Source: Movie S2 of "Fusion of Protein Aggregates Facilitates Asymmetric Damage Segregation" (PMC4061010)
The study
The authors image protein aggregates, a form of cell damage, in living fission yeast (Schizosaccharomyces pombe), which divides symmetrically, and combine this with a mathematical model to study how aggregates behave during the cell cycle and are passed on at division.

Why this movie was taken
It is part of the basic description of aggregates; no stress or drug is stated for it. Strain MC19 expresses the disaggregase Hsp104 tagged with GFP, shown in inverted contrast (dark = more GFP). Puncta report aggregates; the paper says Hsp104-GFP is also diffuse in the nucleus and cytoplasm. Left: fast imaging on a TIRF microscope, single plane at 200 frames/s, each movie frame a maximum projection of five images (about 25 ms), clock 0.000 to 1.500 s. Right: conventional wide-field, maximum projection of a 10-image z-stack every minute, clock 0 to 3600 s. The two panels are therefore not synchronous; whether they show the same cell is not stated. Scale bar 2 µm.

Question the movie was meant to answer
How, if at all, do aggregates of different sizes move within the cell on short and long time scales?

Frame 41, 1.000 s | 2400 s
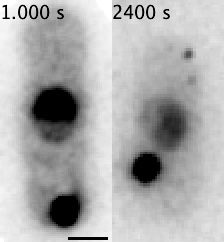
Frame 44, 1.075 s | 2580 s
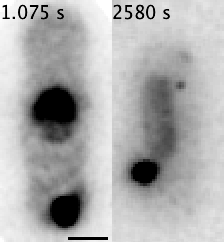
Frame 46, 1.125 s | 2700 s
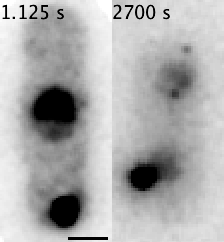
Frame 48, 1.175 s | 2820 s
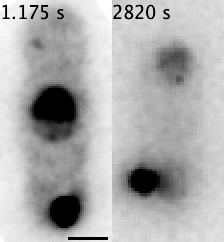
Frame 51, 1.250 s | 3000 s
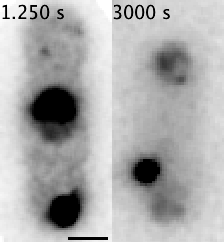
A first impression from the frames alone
The large aggregate is displaced by a passing daughter nucleus and returns almost to its pre-anaphase position. Frames: the large aggregate shifts about 0.65 µm tipward (2400-2820 s) as the nucleus draws level. It then moves back about 0.5-0.6 µm by 3000-3060 s while the nucleus continues tipward, and settles within roughly 0.1-0.2 µm of its 2400 s position. It stays there to 3240 s. Inference: a freely diffusing body pushed by a nucleus has no reason to come back to the same place. Near-complete return looks like recoil from an elastic surrounding (viscoelastic cytoplasm, organelle cage or tether). The competing explanation is reversible flow of cytoplasm around the nucleus. If recoil is right, the aggregate is immobile because it is elastically held, not only because it is large, and this would help keep it in its half through division.

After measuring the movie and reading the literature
Protein clump nudged by nucleus, then slides back
In one of two dividing fission yeast cells, a large protein clump is carried about 0.65 µm towards the tip as a daughter nucleus passes and slides back to about its old place in five minutes; the other cell shows only about half the return, so a spring-like cytoplasm is not demonstrated.

What could not be tested comes first. Telling elastic recoil from flow needs an inert tracer in the same half, 3D positions and many anaphases. None is available, so the cause stays open. The evidence is two cells: one near-complete return, one half return.

Seen, 1 of 2 cells. In Movie S2 the lower daughter nucleus meets a large aggregate. The aggregate moves 0.65 µm tipward from 2400 to 2820 s, comes back 0.62 µm by 3120 s, then sits at 8.40 ± 0.02 µm. Thresholds and edges agree, and whole-cell shift is too small. Of 36 five-minute displacements before anaphase none reaches 0.5 µm, though one of 37 four-minute ones does, so this is unusual for this aggregate but not of another order. 'The same place' is looser than it looks: the end point is 0.03 to 0.16 µm from its earlier position, depending on the reference, and the aggregate had wandered over 0.63 µm before.

Seen, the other cell. In Movie S1 an aggregate moves 0.56 µm tipward and recovers 48-52%, at three thresholds; its sideways shift is not recovered. A different tracker showed no return there; I judged it unreliable on a saturated spot. Full return therefore repeats in 0 of 1 testable movies. Movie S3 cannot test it.

Inferred. In Movie S2 the aggregate moves tipward while the nucleus is mid-ward of or level with it, and mid-ward once the nucleus lies tipward, as pushing followed by exchange of tip contents would give. Against this, separation grows to about 1.7 µm during the return, so contact does not complete it, and in Movie S1 the aggregate moves mainly after the nuclear centre has passed. A tip punctum in Movie S1 moves mid-ward as the nucleus arrives and mostly stays, so exchange of contents occurs in that cell. I prefer push plus flow (about 55%) to elastic recoil (about 15%).

Stillness afterwards is no evidence for a tether: motion was already low before anaphase in both cells, and also at the start of Movie S2.

The nearest paper is the source itself, which says the anaphase nucleus may displace aggregates and reports subdiffusion near 2,000 s, but no anchoring to cytoskeleton or lipid structures. Figures 1 and 3 show no return; S1-S4 were readable only as legends. In 40 nm particles no elastic response was detected. What is left as new is the return itself, in one cell fully and in one by half. It is real but small and unexplained.

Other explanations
1. Elastic or viscoelastic recoil (about 15%). Tests needed: inert tracer, return against holding time, ER or organelle disruption; none can be run here. For: return to within 0.03-0.16 µm; slowly rising MSD before anaphase (0.026 to 0.037 µm² from lag 2 to 8 min) and step autocorrelation -0.24, which tracking noise can also give. Against: only 48-52% return and no sideways return in Movie S1; wandering over 0.63 µm beforehand, so no fixed home; needs a memory of 5-7 min. 
2. Co-motion with nuclei that retract from the tips after anaphase (about 15%). For: Movie S1's aggregate drifts back while its nucleus stays tipward or backs off. Against: Movie S2's aggregate has covered about 72% of its return by f51, with the lower nucleus still near its most tipward. 
3. Diffusion by chance (about 10%). The paper's large-aggregate diffusion (about 0.24 µm² at 500 s, read from Figure 1B) gives about 2% for a backward move of at least 0.55 µm in 5 min, and 0 of 36 pre-anaphase 5 min displacements reach 0.5 µm; but the event was picked after viewing. 
4. Drift, focus or segmentation artefact (about 5%). Shift too small, thresholds agree; motion in z is invisible in a projection.

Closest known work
Nearest is PMC4061010, the source (opened): same strain and cells, aggregates displaced by the anaphase nucleus. What is left as new: one near-complete and one half return after the nucleus has passed. 
PMC10027447 (opened, passages): 40 nm GEMs in fission yeast move by near-simple diffusion, no elastic response detected at that size; particles are far smaller, none is displaced by a nucleus. 
PMC6857596 (opened, passages): lipid droplets move freely in growing fission yeast and freeze in prolonged starvation; describes cytoplasm as viscoelastic; no nuclear passage. 
PMC7814194 (opened, keyword search without a match): nuclear displacement by actin in mitotic arrest, a different question. 
Ten searches gave no direct match in open titles and abstracts; classic work such as Tolić-Nørrelykke 2004 was seen only as a citation.

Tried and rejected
Mitotic quieting as the reason the aggregate stays put: in Movie S2 rms step is 0.16 µm at f10-33, 0.067 at f33-41 and 0.030 at f53-61, but it was also 0.07 at f1-10, so low motion is not specific to mitosis; Movie S1 goes from 0.25 (f36-42) to 0.08-0.09 (f43-50) and 0.07 (f54-61). Kept only as a note that stillness is not evidence for a tether. 
Aggregate-nucleus coupling in interphase: step correlation 0.19, permutation p 0.16; noisy nuclear centroid and no positive control, so uninformative. 
Tip punctum as drift marker in Movie S2: tracking jumped, dropped; no tracer in the lower half. 
DoG tracker on Movie S1's large aggregate: shows no return (73.8 px at f54, 74.2 at f61), against my reading; set aside because it lost the object in early frames and picks arbitrary peaks in a saturated disc; three threshold tracks and the frames show about half return. 
First nucleus segmentation merged both daughters and was replaced. Checks failed.

